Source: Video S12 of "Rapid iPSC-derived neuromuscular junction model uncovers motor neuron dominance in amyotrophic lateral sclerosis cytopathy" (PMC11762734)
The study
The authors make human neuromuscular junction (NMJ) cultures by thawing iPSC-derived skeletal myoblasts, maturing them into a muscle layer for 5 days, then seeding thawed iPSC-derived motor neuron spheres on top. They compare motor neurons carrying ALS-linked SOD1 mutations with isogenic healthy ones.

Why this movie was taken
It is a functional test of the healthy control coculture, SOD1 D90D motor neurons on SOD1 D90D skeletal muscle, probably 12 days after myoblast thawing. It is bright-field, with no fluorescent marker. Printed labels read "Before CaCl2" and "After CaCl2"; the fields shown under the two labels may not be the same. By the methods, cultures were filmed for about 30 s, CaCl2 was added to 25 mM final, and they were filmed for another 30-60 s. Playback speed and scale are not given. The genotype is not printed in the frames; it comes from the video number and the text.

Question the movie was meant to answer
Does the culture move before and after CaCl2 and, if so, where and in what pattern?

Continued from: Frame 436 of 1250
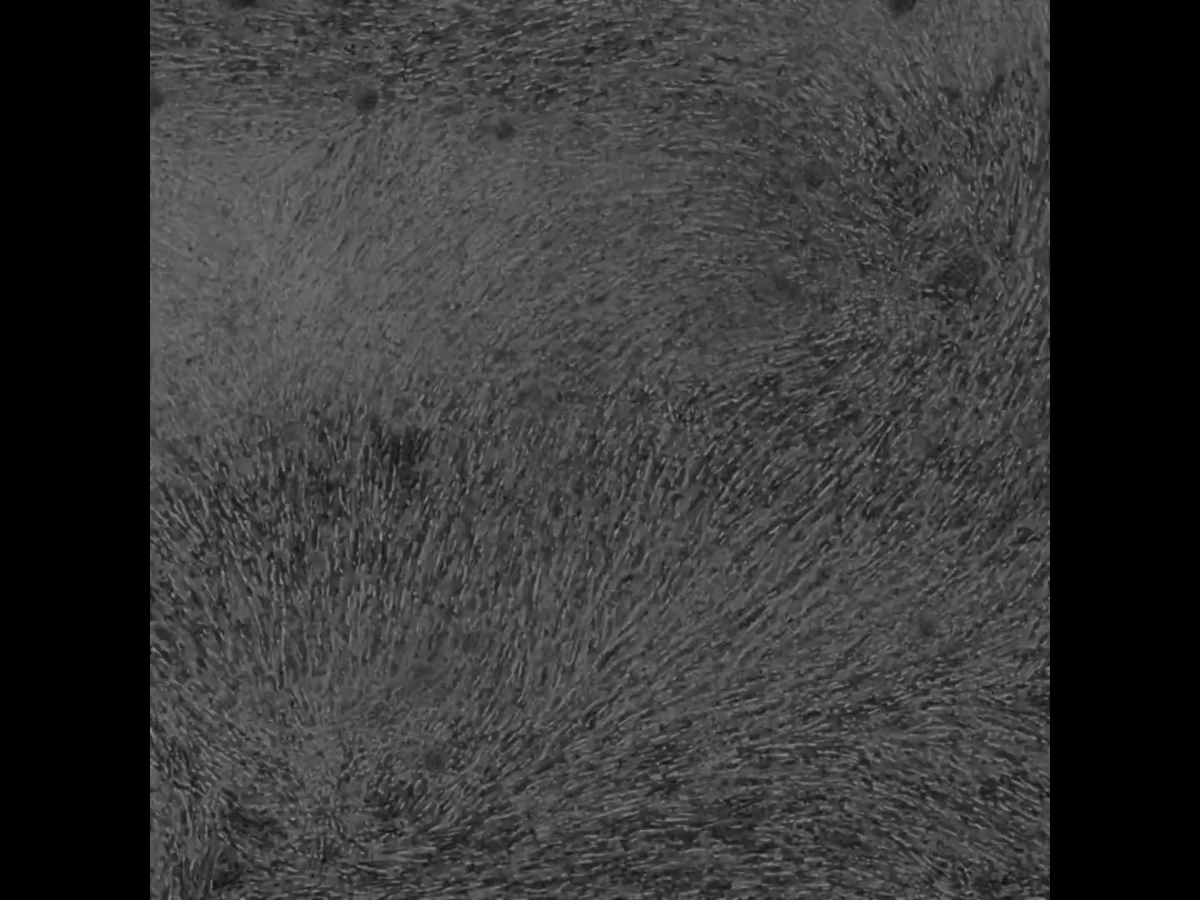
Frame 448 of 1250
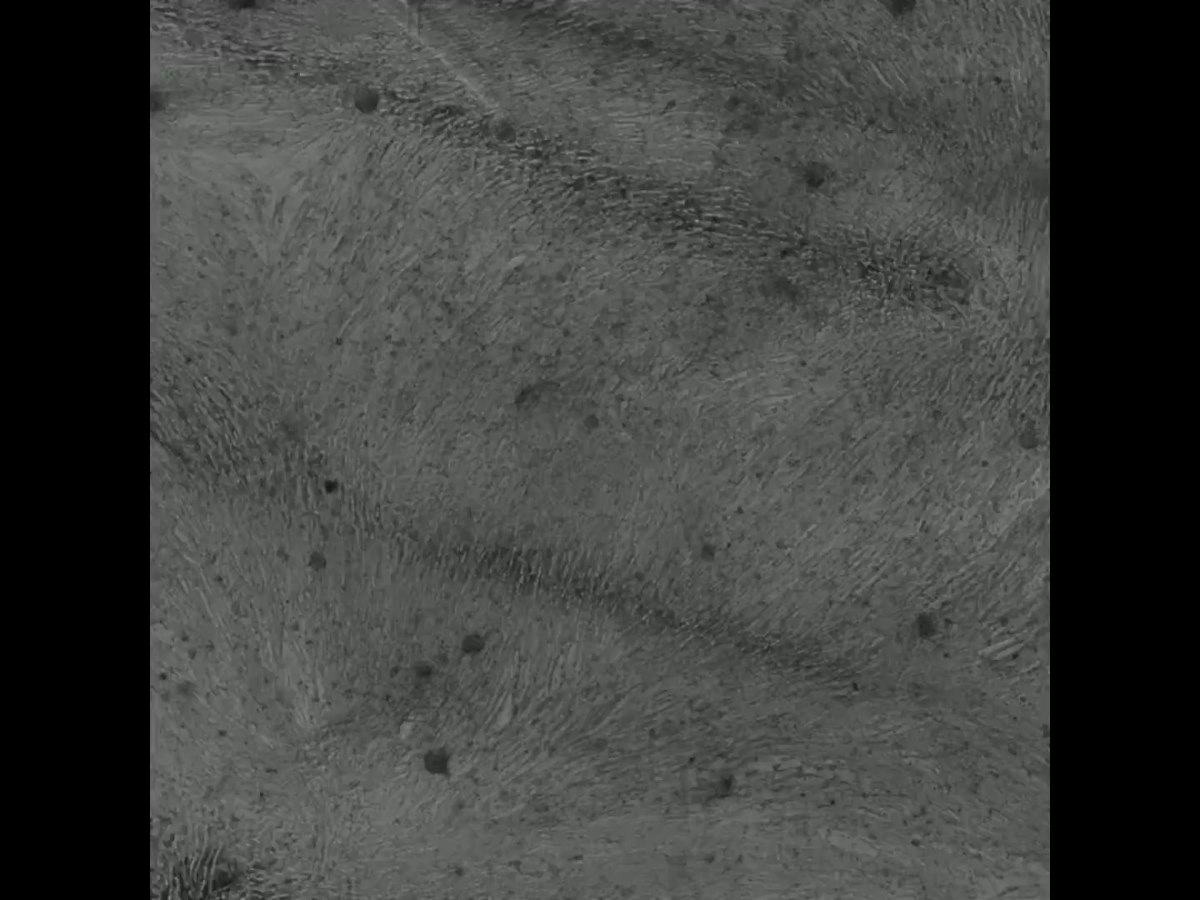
The muscle sheet goes through two more cycles of fading and recovery without visible contraction. Its cells regain full contrast, break into slanted bands, sharpen again, then fade to two narrower bands, about six frames per cycle. Through this, the fan of cells in the upper-left domain keeps its convergence point and spacing, and the dark patch below it returns in place, so neighbouring tissue is not being dragged.

The rhythm does reopen the contraction idea, since synchronised myotubes can pulse repeatedly, and the upper bands recur along nearly the same path. But the lower band changes slant and position and crosses several alignment domains. A standing wave at the medium surface, reflected from the well walls, explains a rhythm with a shifting pattern more easily. Contraction mainly toward or away from the lens cannot be excluded.

The left-half speck I thought might be drifting reappears in the same spot, so it is fixed and shows only under some optical conditions. A calcium response is still neither shown nor ruled out.

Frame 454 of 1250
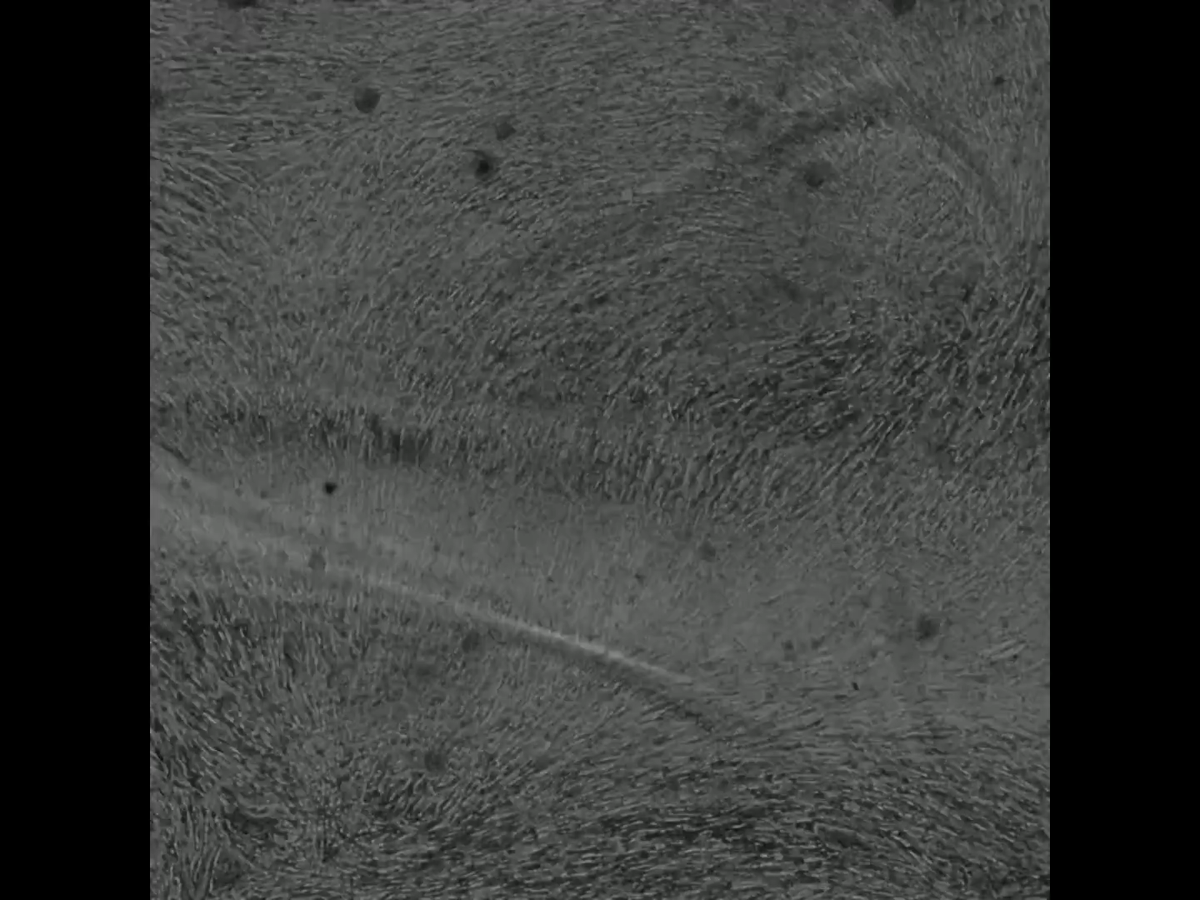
The muscle layer still shows no shortening of its own while its cells pass through another cycle of recovery and fading. Contrast returns within about two frames, strongest in the lower-right domain, and by the third frame after that a faded band cuts across the sheet from its left margin. At that domain, the cells keep their diagonal-to-horizontal turn, and a short group of bright cells and a rod-like speck reappear in place. Contracting myotubes should have dragged these landmarks along their axes.

The band's lower edge is a thin bright line that crosses the cells, and it has changed slant since it first appeared. A curved medium surface focusing the lamp would produce such a line, whereas myotube shortening would not readily do so. A hooked arc now replaces the upper bands, so the recurring path I noted at frame 448 did not hold, and that hint of contraction weakens. Twitches smaller than this disturbance, and any calcium effect on transmission, remain untested.

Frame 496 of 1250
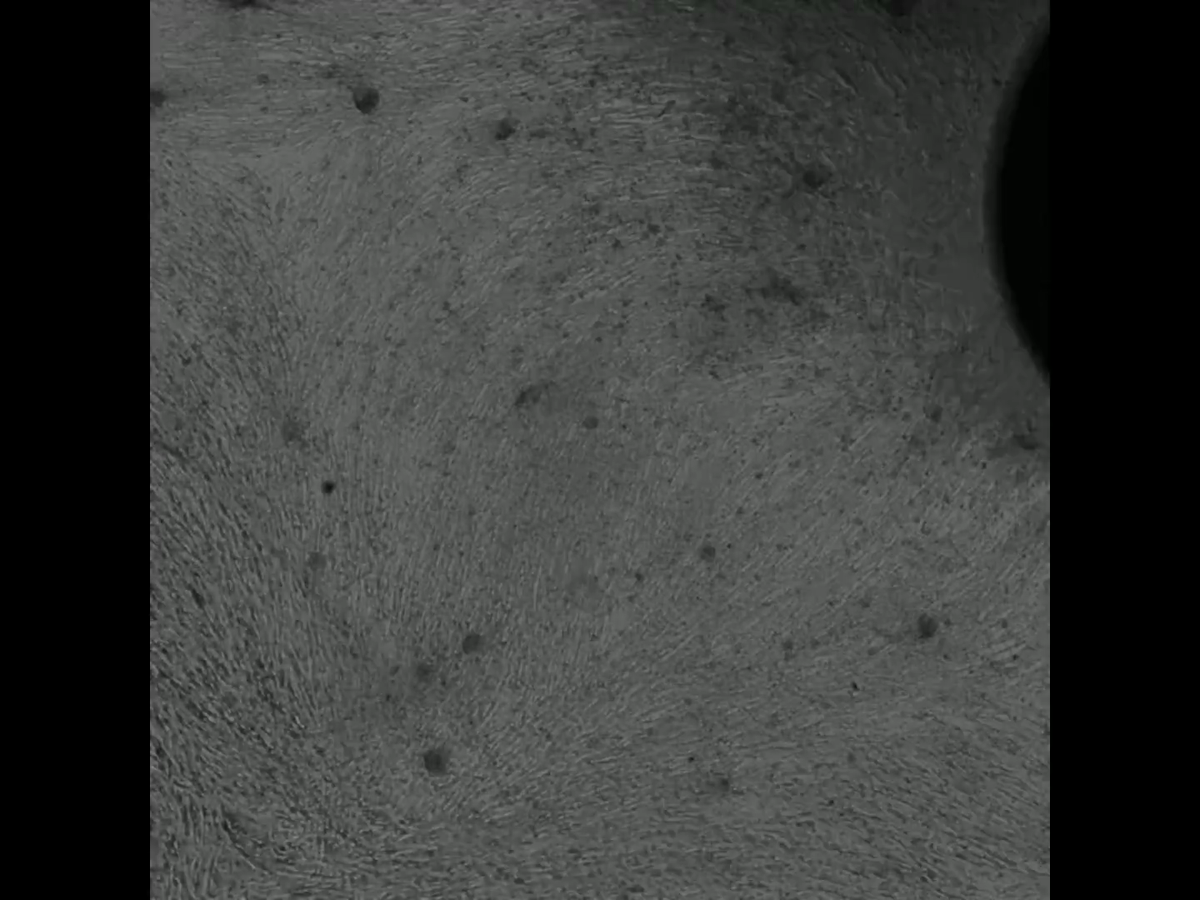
The muscle sheet remains passive while something outside the culture, probably a pipette tip or an air bubble, moves in over it. A smooth-edged, opaque body enters beside the upper-right domain and advances within about seven frames, after passing shadows had already crossed that side. Nothing in the sheet could form such an edge, and the myotubes next to it are neither dragged nor realigned. The fan in the lower-left domain and the dark patch near the upper-right boundary also hold position as cell contrast flattens.

If this is a pipette, CaCl2 may be arriving only about now, so my earlier guess that it was already present from frame 403 is uncertain, and the stillness so far may not be a response to calcium at all. Any added calcium would still have to mix and diffuse to terminals and muscle.

Fine dark lines crossing the upper-right domain could be neurites, but without a marker scratches or fibres are equally possible.

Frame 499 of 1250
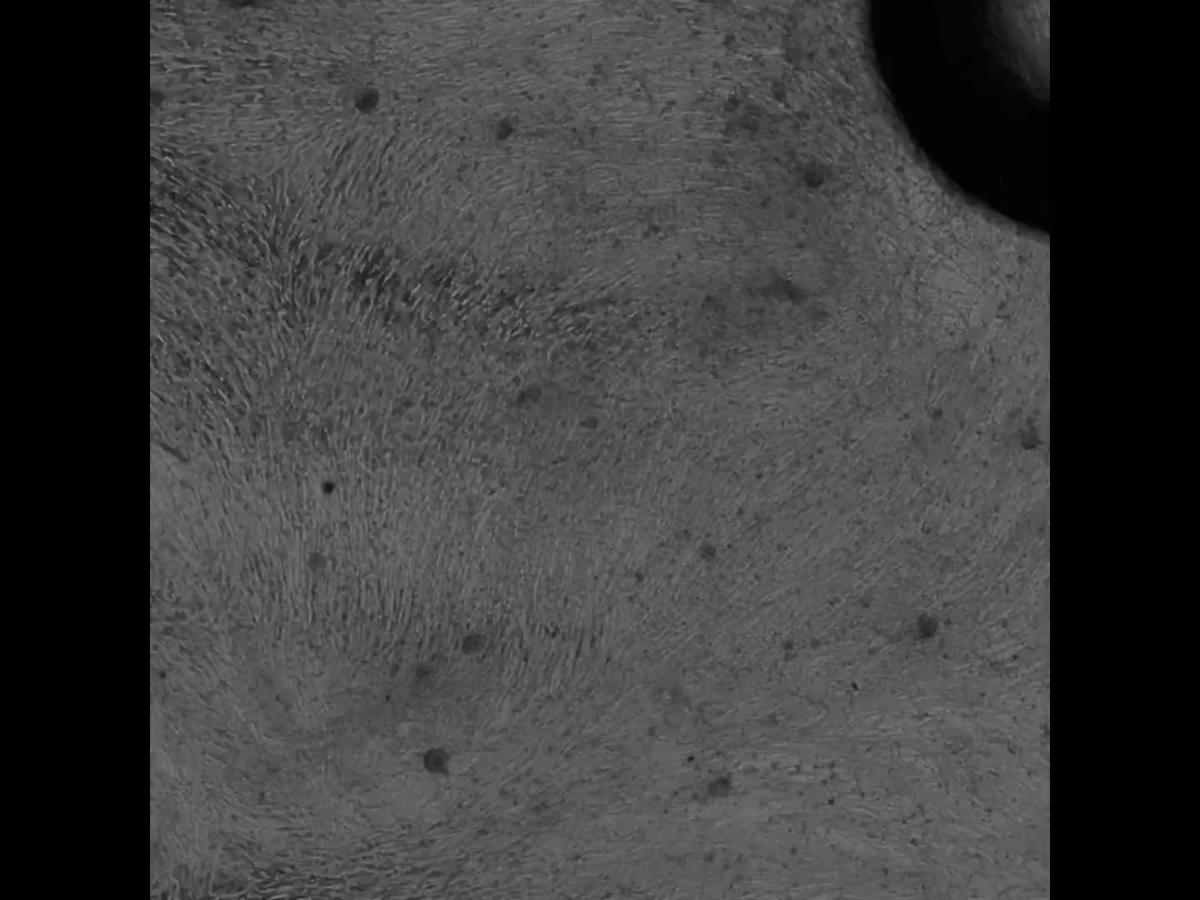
The muscle sheet stays passive while the opaque body, now more likely an air bubble than a pipette tip, slides across it. Within three frames the body moves up over the upper-right domain and shows a brighter interior inside a thick dark rim. A bubble bends light away in this way, although the open end of a tip could look similar. The cells it uncovers are intact, and the dark patch at the domain boundary and its neighbouring spots have not been dragged, so the body probably floats above the culture.

In the left-hand fan, strong contrast shifts from the lower cells to a slanting band higher up, but the cells keep their orientation. Local shortening should have displaced them, so a tilting liquid surface remains the better explanation.

A bubble would suggest recent handling, but it cannot date CaCl2 arrival, so my pipette-based timing weakens. The fine lines near the body look like a branching mesh, compatible with neurites but also with fibres or scratches.

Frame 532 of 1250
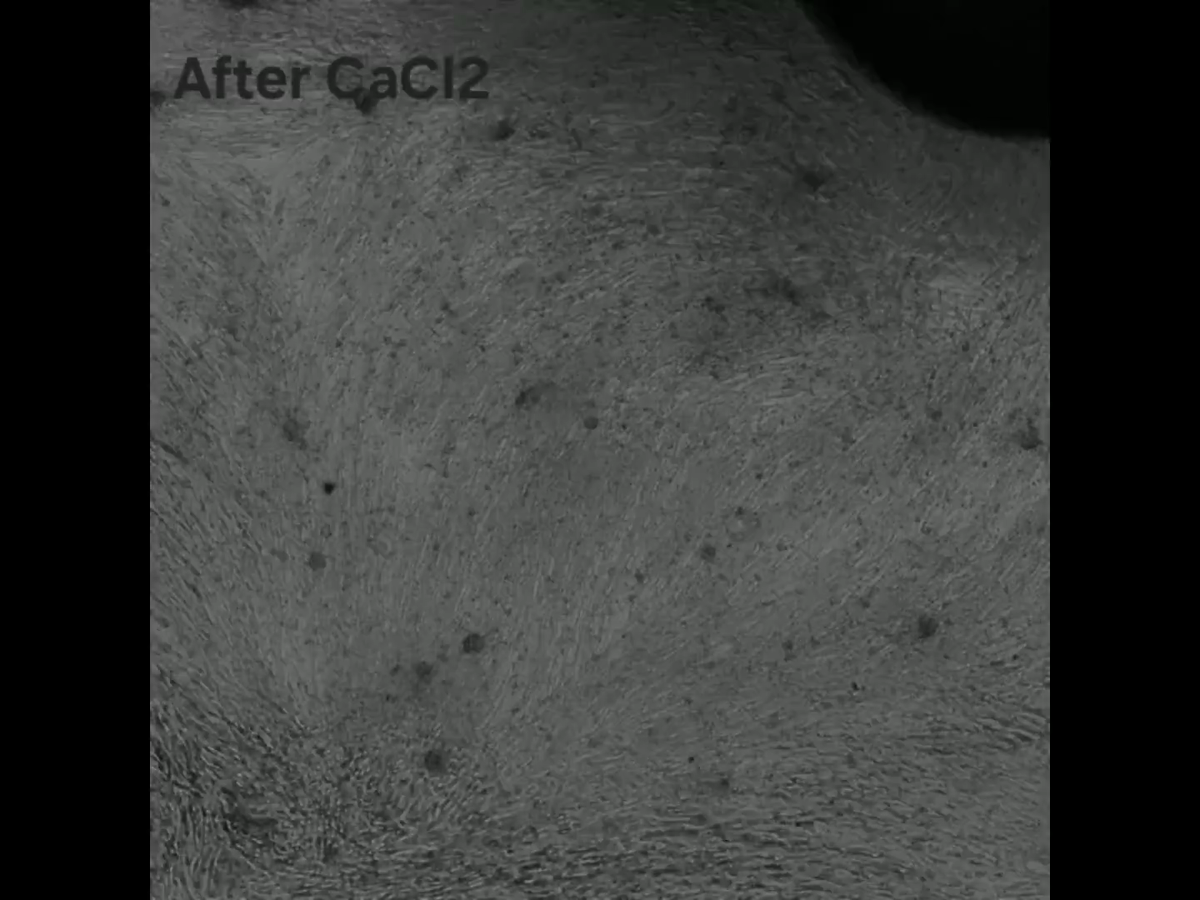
The muscle layer shows no visible contraction in its longest calm spell since the disturbance began. For about 22 frames the fan of cells, the disordered patch where they converge in the lower-left domain, the dark patch near the upper-right boundary and the branching mesh all hold position while the opaque body creeps a little farther over the upper edge of the field. This is the clearer view I wanted at frame 427, and it argues against a sustained contracture or large repeated twitches, though brief or tiny ones could be missed.

The "After CaCl2" label appears partway through this calm but need not mark when calcium arrived. If calcium is already present, terminals may still be waiting for it to mix in. Motor neurons may also not be firing, since more external calcium increases release mainly when action potentials open calcium channels.

Then, within about three frames, the fan fades and a shadow spreads beside the body as it shifts farther along the upper edge, yet landmarks stay in place. Another shift of the liquid surface explains this better than muscle shortening.

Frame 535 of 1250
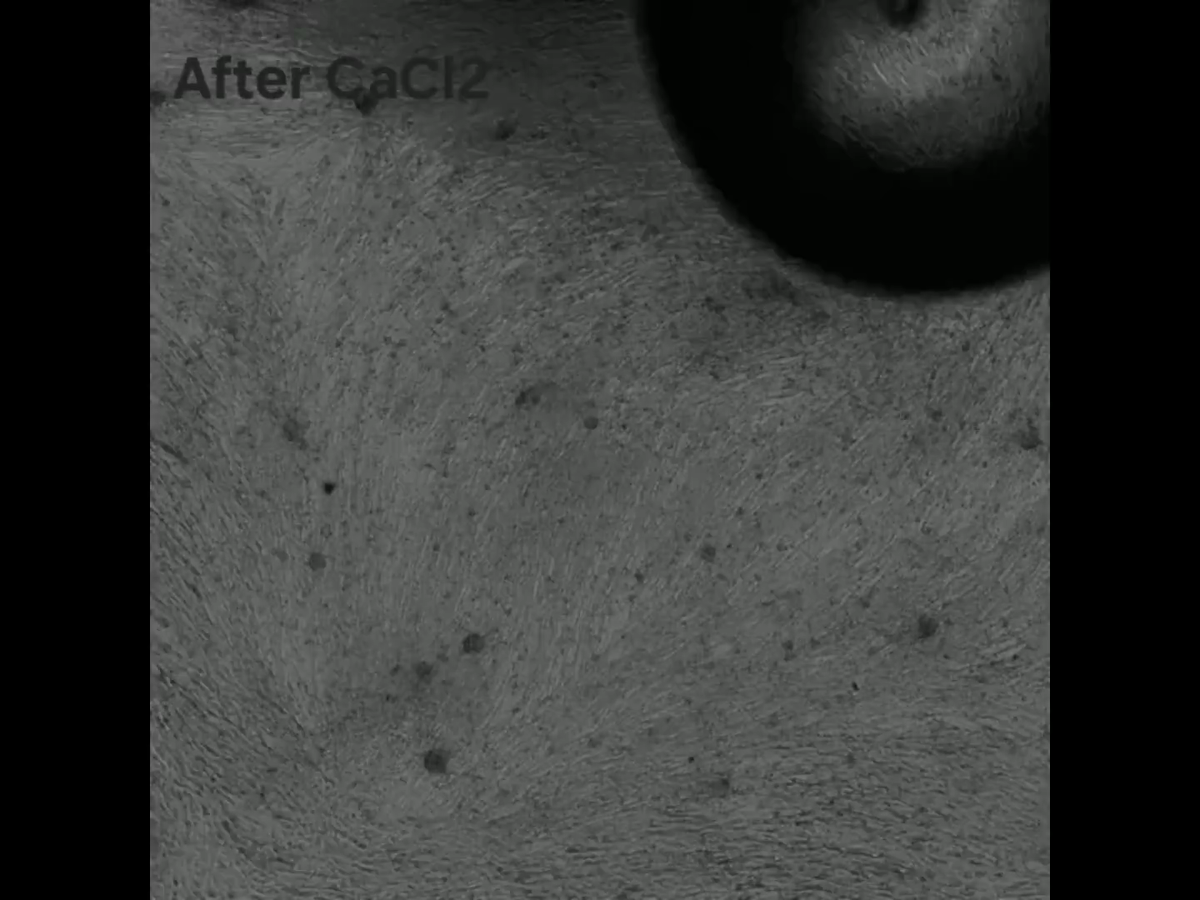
The muscle sheet still shows no shortening while the floating body swings deeper over the upper-right domain within about three frames, continuing the slow advance seen at frame 532 much faster. It is now almost certainly an air bubble, because elongated cells show through the bright centre of its thick, round rim. The dark patch at the domain boundary, now beside the rim, and the branching mesh below it keep their positions, so the bubble is not dragging the culture.

In the lower-left domain, the disordered patch loses its strong contrast, yet the fan of cells above it keeps its orientation and nearby spots stay put. Myotubes contracting there should have pulled the fan along its axis, so shifting liquid remains the better explanation.

Such stirring would help mix any added calcium toward terminals and muscle, but these few frames show no response to calcium or to the fluid motion itself. Small twitches under the rim would be hidden.

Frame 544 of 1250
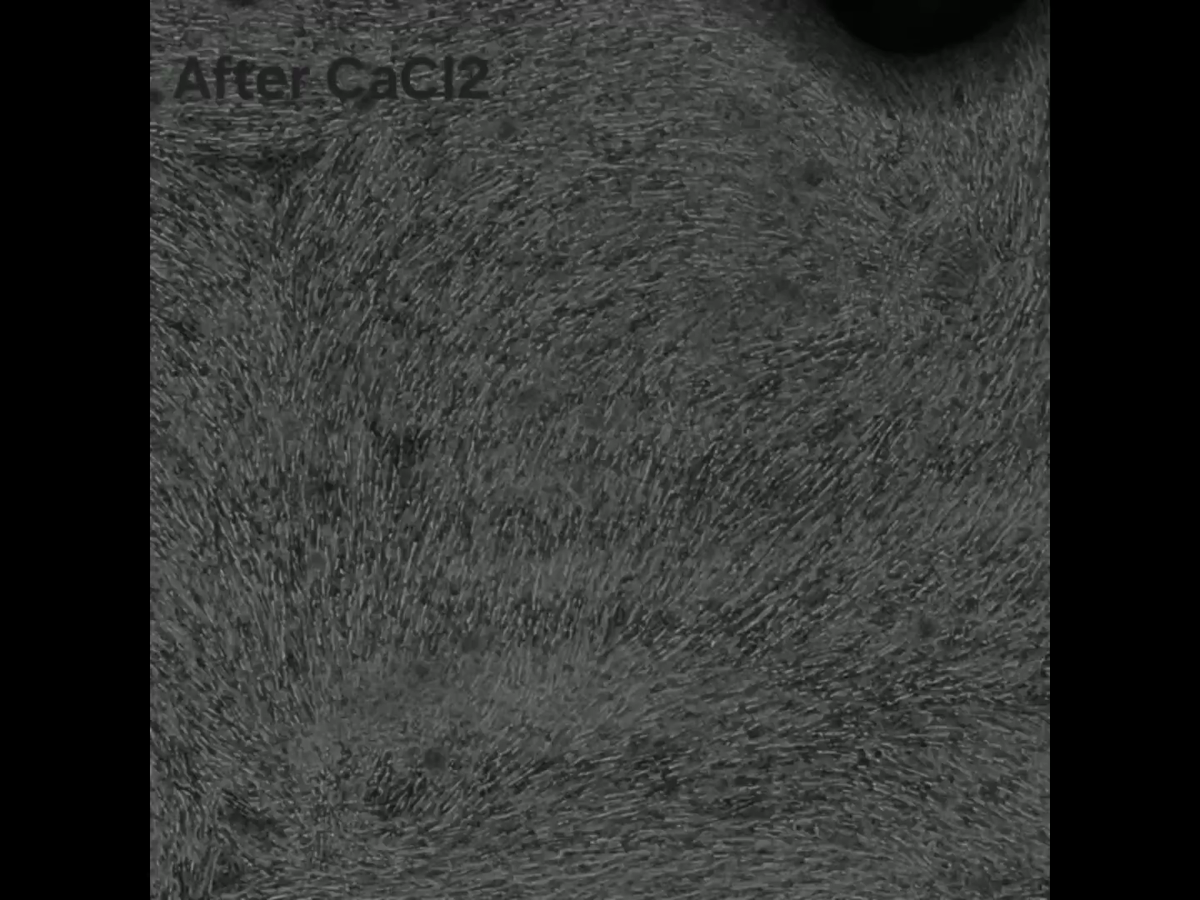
The muscle sheet comes through the bubble's passage intact, with no visible shortening. It holds still at first, then within about eight frames the bubble withdraws and cell contrast rises sharply across nearly the whole sheet, most of it between two closely spaced frames. The lower-left fan keeps its convergence point, and the newly exposed upper-right swirl shows continuous, curving cells with no tear or bunching. Synchronous contraction might lift cells into focus, but differently oriented domains should also drag their neighbours. A simultaneous change with the bubble's retreat favours altered light or focus.

Many fine specks and the branching mesh fade as the cells sharpen, so they may lie in another plane or show only under certain lighting. That weakens my reading of the mesh as possible neurites, though fine processes could simply be masked by muscle texture.

This clearer view of the myotubes argues against sustained contracture, but it is too brief to exclude twitches. Whether calcium has increased acetylcholine release remains untested.

